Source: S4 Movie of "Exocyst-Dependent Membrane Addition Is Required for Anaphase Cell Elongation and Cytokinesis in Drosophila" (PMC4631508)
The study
The authors ask what the exocyst, a protein complex that tethers vesicles to the plasma membrane, does during cell division in living tissue. They film dividing primary spermatocytes from wild-type and mutant males and measure cell geometry by automated 3D segmentation.

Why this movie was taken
It is the wild-type reference for the mutant movies. The cells express two GFP markers, imaged together in one greyscale channel: PLCδ-PH-GFP, which marks the plasma membrane, and β-Tub-GFP, which marks microtubules and the spindle. The two can be told apart only by shape and position. Testes were dissected, placed in oil and imaged by spinning disc confocal microscopy. Image stacks were taken every 60 s with 1 µm Z-spacing; the paper does not say whether the movie shows one plane or a projection. It has a single panel of 60 frames, with no clock visible in the frames supplied. The caption gives a 10 µm scale bar, but none is visible in those frames. Acquisition was at 0.166 µm per pixel; whether the movie file keeps that scale is not stated.

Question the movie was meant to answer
How do the shape and outline of a wild-type male germline cell change over time during division, and what do its microtubules look like meanwhile?

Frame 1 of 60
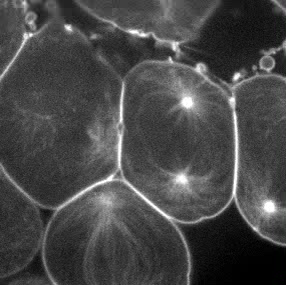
These are primary spermatocytes, very large germline cells that divide by meiosis I within a cyst of sister cells, whose divisions are usually nearly synchronous. PLCδ-PH-GFP binds PI(4,5)P2 and so outlines each plasma membrane; contacts between neighbours look brighter than free edges, probably because two membranes lie together there. β-Tub-GFP reports microtubules, which form asters at the centrosomes, then a bipolar spindle, and later the central spindle that helps position the actomyosin ring. Splitting a sphere into two equal daughters of the same total volume needs about 26% more surface, which must come from vesicle delivery or from membrane held in folds. The exocyst tethers such vesicles, so this wild-type sequence sets the normal course of shape change.

The central spermatocyte is starting to prepare its spindle: two compact, intense asters sit on opposite sides of a large, microtubule-poor region bounded by faint arcs, probably the nucleus and its surrounding membranes. Tubulin signal inside that region is already about 70% of the cytoplasmic level, whereas an intact nucleus is nearly dark, so its envelope has probably opened: sudden tubulin entry marks this step in fly spermatocytes (PMC317275), and microtubules stay outside for some minutes afterward (PMC5957430). That suggests early prometaphase, with the centrosomes already separated. The neighbour below is further on, with microtubule bundles bowing out from a pole as in an assembled spindle. The cell to the left shows only diffuse arrays, perhaps because its poles lie off-plane. No cell in view has a furrow, and outlines are smooth, flattened where cells press together.

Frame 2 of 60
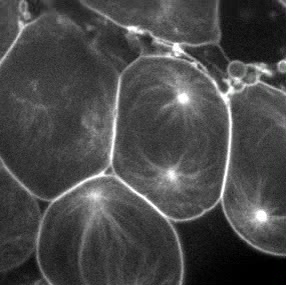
The central spermatocyte is still organising its microtubules around the nuclear region rather than dividing. Its two asters keep almost the same separation over this minute, so the centrosomes are probably already near their final spacing. Bundles from the lower aster now curve more distinctly along the edge of the microtubule-poor region, which fits microtubules growing along the nuclear envelope and its surrounding membranes. A small focus change could also sharpen them, and that aster's dimmer core allows for this.

The right-hand neighbour shows a similar change: its intense aster now sends distinct bundles toward the cell interior. The lower neighbour keeps its bowed spindle fibres, with no sign of anaphase.

No cell has begun to furrow or elongate. The cells have shifted together and their contacts have tilted slightly, probably from settling in the oil preparation rather than from active shape change.

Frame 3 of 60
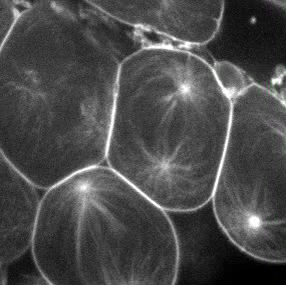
The central spermatocyte is probably starting to build its spindle: microtubule bundles from both asters now reach into the microtubule-poor nuclear region, and a few faint, bowed fibres nearly join the poles, where the last frame showed mostly short rays and arcs around the edge. In fly spermatocytes, microtubules are known to appear inside the nucleus three to five minutes after its envelope opens near the centrosomes, while the side walls of the envelope persist (PMC5957430); that fits an envelope that had already opened here. The poles move only about 4% farther apart, so the main change is in microtubule organisation rather than pole separation. However, both asters look less compact and the small bodies between cells look different, so a shifted focal plane could have revealed bundles that were already there.

The lower neighbour has thicker polar bundles, one ending bluntly inside the cell, perhaps a kinetochore fibre meeting a chromosome. Fibres converging from its far side suggest the opposite pole.

No cell shows a furrow or clear elongation; the outlines mostly shift and tilt together.

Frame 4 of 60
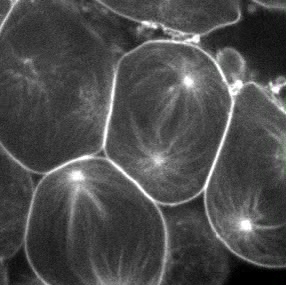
The central spermatocyte now looks more convincingly to be building a spindle: the bundles between its asters are denser and longer, and several bow across the former microtubule-poor region to nearly link the poles. That they persist and strengthen supports prometaphase assembly, probably through microtubules capturing chromosomes and overlapping with those from the opposite pole. Focus still contributes, since a dim cell has appeared in the previously dark gap below. Pole spacing grows only slightly, within what tilt or refocusing could produce. The pole axis turns by a few degrees, but the cell's side contacts tilt by about as much, so the whole cell is rotating rather than the spindle reorienting inside it.

In the lower neighbour, the blunt-ended bundle persists, which favours a kinetochore fibre, and the fibres converging on the opposite pole are clearer. No anaphase shortening is evident.

All outlines remain unfurrowed; the central cell's rounder free edge probably reflects shifting contacts.

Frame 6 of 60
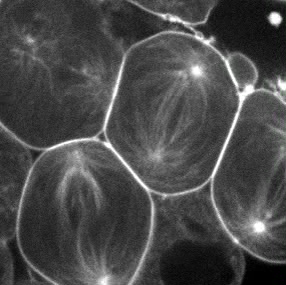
The central spermatocyte is lengthening its spindle as it assembles it. Its poles move apart by roughly a tenth over these two minutes, a little in each minute, while the cell body gets no longer. More fibres now run almost continuously between the poles, so probably motors such as kinesin-5 are sliding overlapping antiparallel microtubules outward. Because the lower aster is blurrier, a tilting spindle could account for part of the gain. The spindle axis turns along with the cell's side contacts, which again points to whole-cell rotation.

The right-hand neighbour now shows bundles crossing from its bright pole toward the opposite one, consistent with spindle assembly there too. The left cell's second aster is clearer, supporting the earlier guess that its poles lay off-plane.

In the lower neighbour, both poles are now visible and the thick bundles bow outward. The blunt-ended one has not shortened, so there is no clear sign of anaphase. No outline has furrowed.

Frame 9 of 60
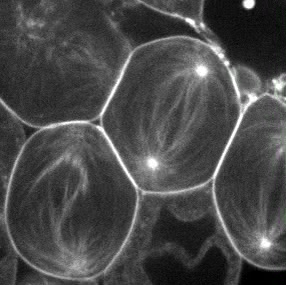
The central spermatocyte keeps lengthening its spindle while its body does not lengthen. Its poles move apart by about another tenth, with most of the gain before the last minute, and separate bowed bundles now join two sharp asters. This fits late prometaphase, with motors probably still sliding overlapping microtubules outward. The lower aster's sharpening mostly reflects better focus, so the spindle may also have levelled, adding to its apparent length.

In the lower neighbour, the bundles from the upper pole splay apart, one slanting toward the lateral cortex, while a fibre from the opposite pole now reaches the blunt-ended bundle. Opposed ends like these could be kinetochore fibres pulling on one bivalent from both sides, though no chromosomes are labelled. The blunt-ended bundle looks somewhat shorter, but both asters have blurred, so a new section through the spindle explains this as well as anaphase does.

The left cell's asters fade, probably by leaving the focal plane. No outline has furrowed, so the spindles are changing before the cell surface does.

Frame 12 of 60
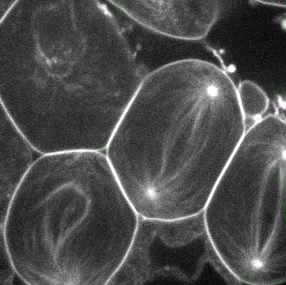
The central spermatocyte is still pushing its poles apart without dividing. Their separation grows by about an eighth, more slowly in the last minute, while the cell body lengthens by only a few percent at most. Its many bowed fibres now resolve into a few longer bundles flanking a microtubule-poor core. This fits continued sliding plus bundling as prometaphase matures, although a changed focal plane could also hide some fibres.

The right-hand neighbour shows the same arrangement more clearly: two thick bundles join its poles around a dark core, probably space holding unlabelled chromosomes.

In the lower neighbour, the blunt-ended bundle has merged with the fibre from the opposite pole into one curved path. This weakens my kinetochore-fibre reading: the gap may simply have been an out-of-focus stretch, and the result gives no support for anaphase.

The left cell reveals an oval, rimmed region, probably its nucleus or surrounding membranes, so it may lag its neighbours. No cortex has furrowed.

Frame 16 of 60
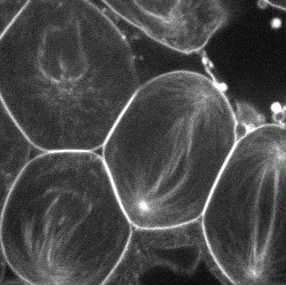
The central spermatocyte's spindle is approaching full length: its poles separate by at most about a twentieth over these four minutes, far less than before, while the cell body does not lengthen. Outward sliding is therefore probably becoming balanced by opposing forces, as expected near metaphase. However, the upper aster fades steadily while the lower stays sharp, so that pole is leaving the plane and a tilted spindle could hide further growth.

The right-hand neighbour's poles gain slightly more, and its two main bundles lie closer together around the dark core.

The left cell, which lags, is probably entering prometaphase. Its lower aster now sends a short bundle into the oval region while arcs still line the rim, consistent with microtubules penetrating an envelope opened near the centrosome.

In the lower neighbour, the curved path breaks up into several short fibres, but its asters remain blurred, so sectioning remains as likely as anaphase shortening. No cortex has furrowed.

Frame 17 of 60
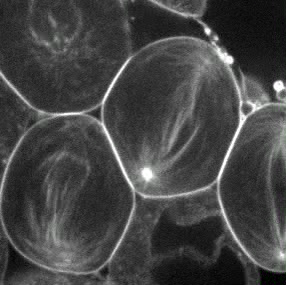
The central spermatocyte's spindle has stopped lengthening within measurement error: its poles keep the same separation this minute, supporting a metaphase-like balance between outward sliding and opposing forces. One bundle from the sharp lower pole now ends bluntly in mid-cell, where it earlier ran on toward the upper pole. It could be a kinetochore fibre, but a similar gap in the lower neighbour later closed, so a new section through a curved bundle is just as likely.

The lower neighbour's short fibres again appear as long bundles leaving one pole, which argues against my suggestion of anaphase shortening. In the left cell, the short bundle inside the oval region persists and looks thicker, supporting prometaphase entry.

The whole group jumps together, while the right neighbour also moves away sideways. The central cell's contacts with that neighbour and the left cell shorten, and its free lower edge widens, so this is probably passive repacking plus refocusing. No cortex has furrowed.

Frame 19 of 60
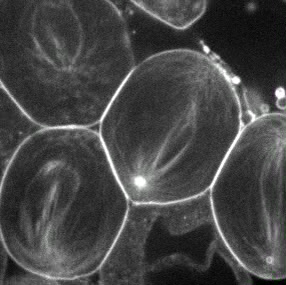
The left cell, the laggard, is now clearly organising a prometaphase spindle. Its lower aster draws into a tighter focus, the base of the oval narrows from a blunt U to a V that meets it, and smooth bundles run from the aster up both sides. The internal bundle persists and lengthens. Microtubules are probably bundling along the membranes around the nuclear region while others probe inside, though better focus may sharpen the effect.

The central spermatocyte holds its spindle without measurable lengthening, but its upper aster has nearly left the plane, so this is weak evidence for metaphase. Its blunt-ended bundle now curves up to join its partner, closing a lens around a dark core, so I withdraw the kinetochore-fibre reading.

In the lower neighbour, bundles that reached the upper curved path a minute ago now stop short of it. Such reversals fit sectioning rather than anaphase. No cortex has furrowed or elongated.

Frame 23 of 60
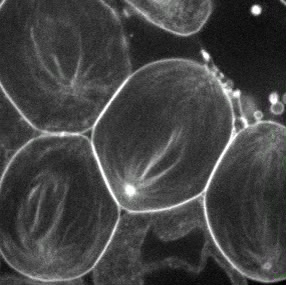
The central spermatocyte appears to be holding at metaphase: its outline keeps the same length and width over these four minutes, and its sharp lower aster stays close to the cortex. The paired bundles from that pole now end about a sixth nearer to it, with most of the change in one minute and little afterward. Kinetochore-fibre shortening in anaphase could do this, but the upper pole is out of plane and the bundles' far ends fade, so a tilted spindle leaving the section is more likely.

The left cell continues building its spindle. The arcs around the nuclear region no longer close into a clear oval, leaving discrete bundles that fan from the lower aster, while extra rays extend outside them. This suggests further remodelling of the nuclear boundary in prometaphase, although defocus could also erase the upper rim.

In the lower neighbour, the bright curved path gives way to separate thin fibres, while the right-hand neighbour's bundles blur; neither shows clear anaphase. No cortex has furrowed.

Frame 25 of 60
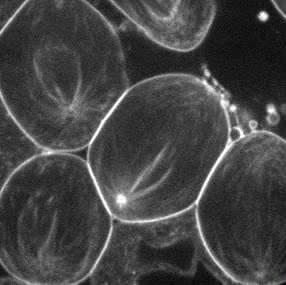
The left cell still keeps a boundary around its nuclear region: the arcs close into an oval again within a minute and stay closed, narrowing to a V at the lower aster. My suggestion that this boundary was being dismantled was therefore probably wrong; its upper rim had just left focus. This fits the partly persistent nuclear membranes known in fly spermatocytes, with the cell still in prometaphase.

The left cell and its lower neighbour progressively peel apart. Their flattened contact shrinks by at least half, and a space opens beside the central cell as both facing ends become more convex. Rising cortical tension at division entry could round them, but passive repacking or a different section could also do this.

The central spermatocyte's paired bundles now end about a tenth nearer the sharp pole, continuing the earlier trend. Early anaphase shortening becomes more worth watching, but with the far pole unseen a tilting spindle remains likely. Its body does not elongate, and no cortex has furrowed.

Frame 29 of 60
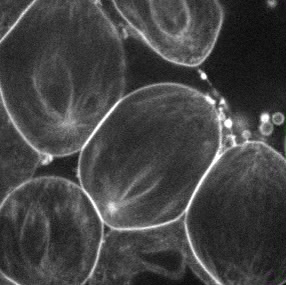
The lower neighbour and the left cell finish peeling apart: they still touch at a small bright body for the first two minutes, then a clear gap opens, and the lower neighbour's contact with the central cell shrinks by over a third. The freed end becomes dome-shaped, which fits cortical rounding at division, though drift of the cells or a shifting section could also separate them.

The central spermatocyte's paired bundles keep shortening toward the sharp pole, by about a fifth over these four minutes. Most of the change comes while that aster is still sharp, so losing the near pole from focus does not explain it. This strengthens the case for early anaphase, though with the far pole unseen a tilting spindle is still possible. Streaks along its lateral cortex become clearer. They are probably astral microtubules; in fly spermatocytes such peripheral arrays are known to reach the equatorial cortex before furrowing (PMC4029619), yet this cell neither elongates nor indents.

In the left cell, the oval narrows toward a lens pointed at both ends, through further remodelling of the nuclear boundary or because the section shifts. The upper cell shows a similar rimmed oval tapering to an aster. No cortex has furrowed.

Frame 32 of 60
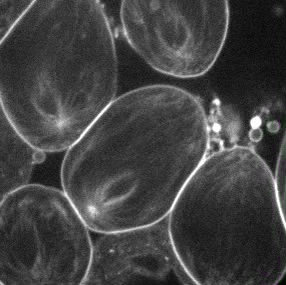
The central spermatocyte may be starting to elongate: its outline becomes a slightly longer, narrower oval, by only a few percent each way. Axial stretching often begins in anaphase, but squeezing by neighbours or a tilting section could do the same. Its paired bundles shorten by about another tenth and bow together around a dark core near the pole, as kinetochore fibres would if they were drawing an unlabelled chromosome set poleward. Streaks along the lateral cortex persist, probably as peripheral astral microtubules.

The upper cell rounds its slanted, pointed end into a smooth dome while a beaded thread linking it to the central cell's edge fades from view. Releasing a membrane tether could let cortical tension round the end, although the thread may simply have left focus. Its rimmed region narrows toward the aster.

In the left cell, the far part of the oval opens and blurs, and the dark core beside its distinct aster becomes shorter. Three cells therefore show a core shrinking toward a pole that stays in view, which favours anaphase in all of them, although this rim has reappeared before. No cortex has furrowed.

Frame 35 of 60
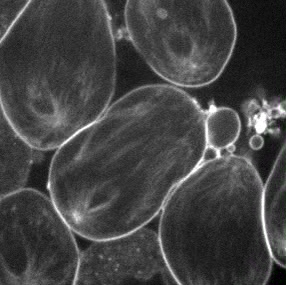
The central spermatocyte has probably entered anaphase and is beginning to furrow. Its outline lengthens steadily by about 7%, while its lower aster stays close to the advancing cortex. In the last minute, both flanks turn shallowly inward on a line nearly perpendicular to the spindle axis, narrowing the equator by about 7%. Paired indentation at mid-cell fits early actomyosin ring contraction better than squeezing by neighbours, so the earlier hint of elongation now looks real.

Two close membranes become separately visible along part of the contact with the right-hand neighbour, as if the inward-moving cortex is peeling away. Long fibres along the spindle axis also sharpen, probably peripheral microtubules that help position the furrow. The paired polar bundles shorten by about another quarter and close around a small dark core, consistent with late chromosome-to-pole movement, though the far pole is unseen.

The left and upper cells show no furrow, but their rimmed regions shrink to small rings beside the asters. Their chromosome sets are probably also being drawn to the poles, so all three cells seem to be in anaphase together. The round, membrane-bound body beside the central cell mostly comes into focus, so it is not evidence of new membrane growth.

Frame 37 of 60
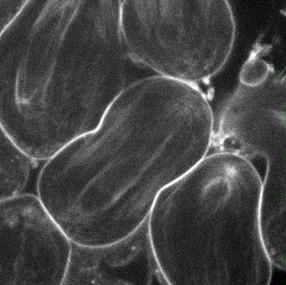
The central spermatocyte is in cytokinesis: its equator narrows by about 8% each minute while the cell lengthens by about 5% each minute. Both notches deepen opposite each other across the spindle axis and persist through refocusing, confirming a furrow, probably pulled in by the actomyosin ring. Simultaneous lengthening lets the cell redistribute cytoplasm toward its poles as the ring tightens; its growing far end now presses broadly against the upper cell. In fly spermatocytes, furrowing is known to start while the poles are still moving apart in anaphase B (PMC5957430).

Long microtubule bundles now cross the furrow plane inside the cell, while others line the flanks under the notches. They resemble the interior and peripheral microtubules known to support furrowing in fly spermatocytes (PMC8870657). The lower aster fades as these appear, so focus contributes.

The right neighbour's membrane fits back into the furrow as one bright contact, so the earlier peeling was temporary or sectional. Its own pole sharpens beside a small dark core wrapped by microtubules, much like the cores seen at the other cells' poles, so it is probably in anaphase or later. The left cell shows long paired bundles leading to a compact end, as in an anaphase spindle, but no furrow.

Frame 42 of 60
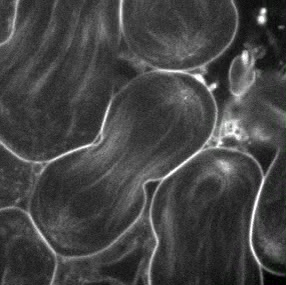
The central spermatocyte keeps constricting: its waist narrows steadily by about 30% over five minutes while the cell lengthens by about a sixth, toward two rounded lobes. The neighbours do not seem to drive this. The right neighbour's membrane stays behind as the notch deepens, opening a gap, and a smaller separation appears at the opposite notch. This fits a ring pulling the cortex inward, with cytoplasm displaced toward both poles.

Its separate long bundles give way to denser arrays concentrated at the waist, especially beside both notches, while diffuse asters remain at the poles. The ring is probably gathering interior and peripheral microtubules into a central spindle as it closes. The dark oval near the lower aster may hold segregated chromosomes or a re-forming nucleus; the right neighbour keeps a similar dark core, ringed by microtubules, against its bright pole.

The right neighbour probably begins furrowing too: both flanks turn inward, narrowing it by about a sixth beside long parallel microtubules, consistent with near-synchronous cyst divisions. Changes in the left and upper cells could be refocusing; neither shows a clear furrow in the part that is in view.

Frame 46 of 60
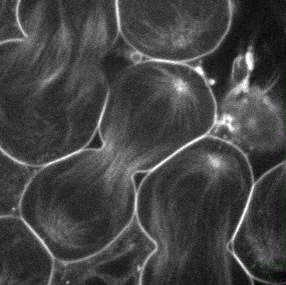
The central spermatocyte keeps closing its ring while its lengthening nearly stops: the waist narrows by about a third at a steady pace, but the cell body gets only about 4% longer. Contraction now mainly sharpens two rounded daughter lobes. The two microtubule arrays beside the notches converge into one dense bundle through the waist, supporting my central-spindle reading; the ring probably gathers them as it closes. The gap at the opposite notch opens into a triangle, as the left cell's membrane fails to follow the furrow.

The right neighbour's furrow is now convincing: it loses roughly another fifth of its width, and its far notch sharpens and separates from the adjoining membrane.

The left cell probably furrows too. One flank folds progressively into a cusp, the other curves inward, and bundles crowd between them, although the second edge is faint. If so, this laggard follows its sisters by several minutes, as in a loosely synchronous cyst. The upper cell shows no furrow.

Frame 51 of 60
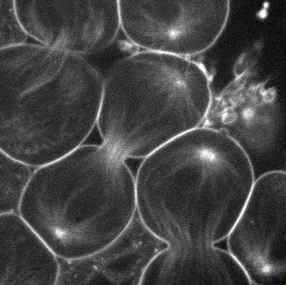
The central spermatocyte keeps closing its ring at an almost unchanged spindle length: its waist loses about another third, steadily, while its asters stay equally far apart. Most of the inward movement comes from the notch facing the right neighbour. The microtubules crossing the waist are squeezed into one dense bundle that fans into both daughters, probably a maturing central spindle gathered by the ring. Much of the membrane for the new furrow walls must now come from delivery or unfolding, which these markers cannot distinguish.

The right neighbour narrows by about 40%, also steadily, and its flanking bundles converge through the waist, repeating the central cell's sequence.

The left cell is now clearly furrowing, with membrane on both sides meeting a narrow microtubule bridge. Its waist falls from nearly twice the central cell's width to less than it, a loss of about three quarters in five minutes. That is faster than the central ring closes at any stage, so this section probably cuts the left cell's ring off-centre and exaggerates the closure; the cell may still have started later than its sisters.

The upper cell shows no furrow, but only one end of it is in view. Vesicle-like bodies beside the central cell could be blebbing or a changed focal plane.

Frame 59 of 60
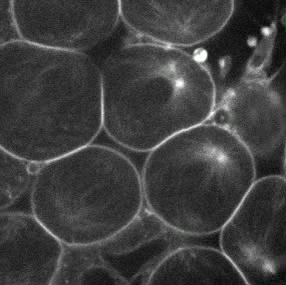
The furrowing spermatocytes are finishing ingression and separating into rounded daughters. By a minute ago the central cell and the right neighbour had each lost over half their remaining waist width, squeezing their microtubules into short, dense bundles as the membranes on either side drew together. The left cell's bridge fades first and a bright, continuous contact replaces it. It began furrowing later, so this early closure may again reflect a section near the edge of its ring rather than an earlier finish.

In the last minute every daughter pair appears fully separate, but the focal plane jumps at once, so this does not show abscission. Fly male germ cells are known to stay joined by ring canals 1–2 µm wide (PMC8870657), which probably lie outside this section.

Asters in the daughters now look double, and in the lower-right cell two foci are visible several minutes before the jump, with their spacing growing by roughly 40%. Centriole pairs are probably separating for meiosis II, although tilt could add to the spacing, beside a dark region that may be a re-forming nucleus.

The vesicle-like bodies stay walled off from the central cell, which argues against open blebs.

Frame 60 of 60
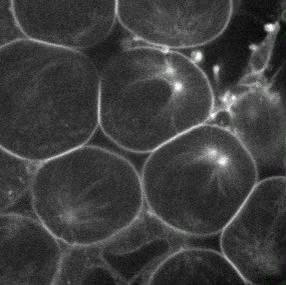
The daughter cells hold their rounded shapes while their centrosomes organise microtubules for what is probably meiosis II. In the two daughters with strong asters, the paired foci are now sharper and clearly distinct, supporting my reading of separating centriole pairs. They move no farther apart this minute, however, so the separation itself is not seen in these two daughters. In the upper of these daughters, microtubules arc from the foci around the dark region, as expected around a re-forming nucleus, and thin fibres run toward the cortex, probably as astral microtubules.

The daughter to the lower left now shows a fan-shaped aster, while the lower-right cell's foci blur, so refocusing explains much of this difference rather than new growth.

The outlines barely change and no furrow is visible in this plane, consistent with completed ingression; whether ring canals still join the daughters remains unresolved.

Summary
Meiotic spermatocytes reorganise microtubules first and remodel their surface later. At 0 min (frame 1) the central cell has two asters flanking a microtubule-poor nuclear region that tubulin has already entered, suggesting early prometaphase. Over about 15 min it assembles a bipolar spindle. Its pole spacing grows by about 55% by 10 min, then slows, although tilt may exaggerate the gain. The body does not lengthen meanwhile, so sliding microtubules probably drive this.

A metaphase-like hold follows. From about 21 to 34 min, the bundles at the in-focus pole shorten by about half and close around a dark core. Similar cores shrink toward poles in the left and upper cells by 34 min. This is probably chromosome-to-pole movement, but its onset is not resolved, because chromosomes are unlabelled and one pole leaves the plane.

Near 34 min the equator indents, probably as an actomyosin ring contracts. The cell elongates until about 43 min, pushing cytoplasm into two lobes. The waist then keeps narrowing at nearly constant pole spacing, gathering microtubules into one dense central bundle by 50 min. Sister cells furrow within minutes, consistent with a loosely synchronous cyst. By 58–59 min daughters appear round and separate, with paired asters, but a focal jump hides the final closure and any ring canal.

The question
The movie answers this partly: clearly for the outline in one apparent section, less clearly for microtubules. The central cell stays smooth and rounded, flattened at contacts (frames 1, 9, 23), then lengthens and indents on both sides (35–37). It becomes two-lobed with a steadily narrowing waist (42–51) and ends as round daughters (60). Ingression shows no regression or obvious stall. Microtubules pass from asters to a bowed spindle (9), to shortening polar bundles (22–35), to interior and peripheral bundles during furrowing (37), to a compact central bundle (46–51), and to paired asters (60). Focus shifts confuse bundle length and anaphase timing. The area in section grows by about a quarter as the cell elongates (33–40), but one plane cannot separate this from refocusing, so total surface area, exocyst function and final separation cannot be read here.

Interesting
1. Elongation nearly stops while constriction continues (frames 44–51). Pole stretching and ring closure may be separate processes, with late furrow walls needing added or unfolded membrane. Pole separation is known to slow gradually in fly spermatocytes while the furrow works (PMC5957430). Moderately sure, since tilt could hide lengthening. Test: 3D segmentation of length, ring diameter and surface area, with a vesicle marker.

2. Neighbours' membranes fit into the early furrow but lag behind it later, opening gaps (frames 37–46). Adhesion may be weak enough for the ring's pull to break, limiting mechanical resistance from neighbours. Fairly sure of the gaps, unsure of the cause. Test: film adhesion and myosin markers, laser-cut contacts, and compare isolated cells.

3. Paired foci appear as furrowing ends (frames 59–60, and from frame 48 in one cell, where their spacing grows by about half by frame 55). Centriole pairs may separate for meiosis II before cytokinesis finishes. Fairly sure of the pairs; the widening rests on one cell and could include tilt. Test: centriole and chromosome markers with 3D imaging, adding a ring-canal marker to time closure.

